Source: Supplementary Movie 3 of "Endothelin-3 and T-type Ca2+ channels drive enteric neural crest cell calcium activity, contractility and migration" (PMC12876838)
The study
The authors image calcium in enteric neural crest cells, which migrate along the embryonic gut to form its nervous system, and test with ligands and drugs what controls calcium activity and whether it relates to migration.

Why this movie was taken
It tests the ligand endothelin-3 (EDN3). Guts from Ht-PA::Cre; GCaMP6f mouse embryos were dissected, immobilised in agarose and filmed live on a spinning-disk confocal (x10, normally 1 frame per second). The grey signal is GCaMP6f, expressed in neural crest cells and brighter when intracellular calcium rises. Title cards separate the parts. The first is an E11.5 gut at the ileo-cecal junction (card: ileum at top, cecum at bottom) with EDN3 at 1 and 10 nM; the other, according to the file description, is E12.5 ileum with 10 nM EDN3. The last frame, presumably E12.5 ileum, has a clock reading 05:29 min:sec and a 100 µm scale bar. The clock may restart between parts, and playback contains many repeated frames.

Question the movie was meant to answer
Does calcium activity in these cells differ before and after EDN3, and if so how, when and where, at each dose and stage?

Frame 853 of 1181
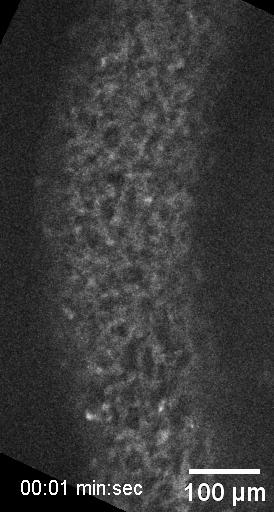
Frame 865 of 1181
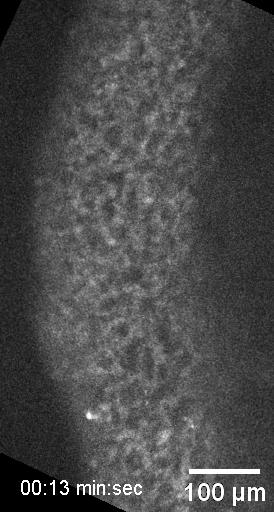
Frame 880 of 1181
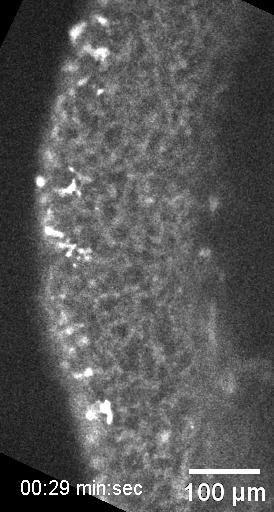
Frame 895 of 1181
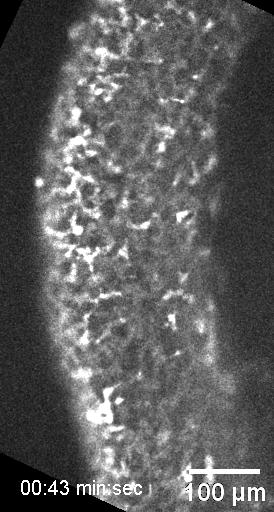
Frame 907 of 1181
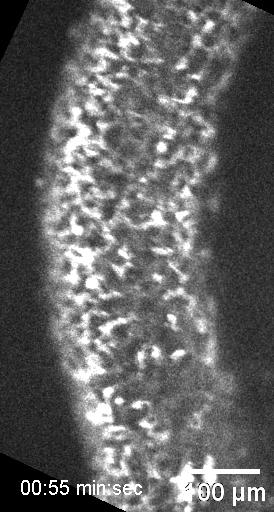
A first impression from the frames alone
The local wave starts where an edge cell was bright before the response and where cells responded early. A small edge cell is already bright at 00:01 and 00:13. A flank group at or beside it is among the early strong responders (00:25-00:43). After the network returns near rest, the group in this same place lights at 03:11-03:13 and launches the only local wave seen. A bright edge cell is again visible there from 01:55 to 02:39. The notes describe these events separately; their shared position suggests a persistent hot spot. It could be a cell group with a low IP3 threshold, high EDNRB, stronger coupling, or a local ligand or ATP source. Slight damage at the exposed edge could give the same pattern. The coincidence is visible at the resolution of single groups, but cell identity across time is inferred.

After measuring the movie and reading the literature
One calcium wave starts beside a bright edge cell
In one embryonic mouse gut, one calcium wave three minutes after endothelin-3 began at or next to a border cell that was bright from the start, largely in cells that had also answered early, but this was seen once, and whether the place is special cannot be told.

Three tests this claim needs cannot be run: repeat launches in a longer film, other guts under the same condition, and staining for EDNRB and viability. What follows concerns 1 wave at 1 site in 1 gut.

When 10 nM endothelin-3 reached this E12.5 ileum, the neural crest network lit up and then recovered. A border cell that was the brightest of 723 spots beforehand stayed visible throughout. Its neighbours jumped at 25-29 s. At 191 s a wave began about 15 µm away and reached 7,887 µm² by 195 s. The field is stable, so the shared position is real. The inner cell forms the largest starting patch, but a second overlaps the edge cell; 2 s sampling cannot order them.

Is the place special? One measurement says perhaps: 89 of 149 origin pixels had answered by 29 s, against 13% for the same patch moved along the flank and 20% of network pixels at that depth. So flank position alone does not account for the reuse, though only one site was tested and the pattern was chosen afterwards.

Other measurements speak against it. Early response is common here: 47% of network points at this depth have a responder close by at 25 s, against 6% overall. Sites responding at 17-21 s launched nothing. The site fired no second wave in 2.2 minutes. A smaller event arose elsewhere. Closeness to the brightest cell has a 0.7% chance, but 3-13% if 5-20 bright spots had counted. An E11.5 wave started without a prominent bright cell, at 4 s sampling. In Movie 8, ATP also lit one border first; its brightest cluster was among the first, yet over 131 spots brightness did not predict onset.

Damage is a serious rival. The authors call round, brilliant cells dead, ATP excites these cells, and lysis of one astrocyte excites its neighbours. But this cell is not clearly round, no lysis is seen, and its fall after the wave is unremarkable, rank 41 of 65.

The paper reports rare waves and border-rich activity, but nothing I looked at, including Fig. S9, maps this wave's origin. The nearest concept is the fly wing-disc initiator cell. My judgement: a real coincidence seen once; an early flank plus a known rare wave is most likely, with an initiator group or a damaged cell both open. Cause and mechanism are untested.

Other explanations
1) PERSISTENT INITIATOR GROUP (low threshold, high EDNRB/PLC, coupling), about 25%. For: reuse of early-responding pixels above the same-depth null; bump 10-20 s before the wave. Against: no relaunch in 2.2 min; other sites at 17-21 s launched nothing; the smaller second event is elsewhere; no receptor or coupling data.
2) DAMAGED EDGE CELL exciting neighbours through ATP or similar, about 25%. For: constantly bright at the exposed border; its haze-corrected contrast does not clearly rise with EDN3 (104-131, clipped); authors call round brilliant cells dead (Fig. S16; peer review); ATP excites ENCCs (Movie 8, Fig. S14d); single-cell lysis excites astrocytes. Against: not clearly round (eccentricity 0.75); no lysis seen; its tracked contrast falls after the wave no more than other spots (rank 41 of 65); no viability marker.
3) DRIFT, SPLICE OR FOCUS ARTEFACT creating the shared position, about 5%. Against: stable field, wave spreads over several frames. For: haze and clipping make first-response onsets approximate.

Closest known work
Nearest opened paper: PMC12876838 (source, opened): same rare radial waves, ATP sensitivity, bright dead cells; does not locate wave origins. 
PMC9364045 (opened, passages): lysis of one astrocyte gives ATP/IP3-dependent transients in neighbours; laser-induced, cell line. 
PMC8601605 (opened, passages): fly wing-disc 'initiator' cells with high PLC activity start waves in coupled 'standby' cells; same concept, other tissue, with modelling. 
PMC4980486 (search result, not opened): injury or stress starts IP3R-dependent waves in wing discs. 
Hao et al. 2017 (ENCC waves): known only through the source paper, not found by search, not opened. 
Left as new: 1 ENCC wave whose start overlaps early EDN3 responders beside a long-bright cell.

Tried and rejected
Drift as cause: rejected. 'The edge cell does not lead' (my first reading): withdrawn, since one origin patch overlaps it. 'Flank position fully explains the reuse' (my first leaning): not supported, 60% against 13-20%. A special fall of the edge cell after the wave (fixed-ROI contrast about 120 to 70): rejected, tracked fall ranks 41 of 65 spots and is gradual. Second event starting at a bright cell: 21-25 px from the nearest of the top 20, chance 38-47%. Movie 5: one group lights repeatedly in place, but the largest detections fall near the drug addition and may be motion or focus, so not counted. Movie 1: no event above about 2,000 µm².

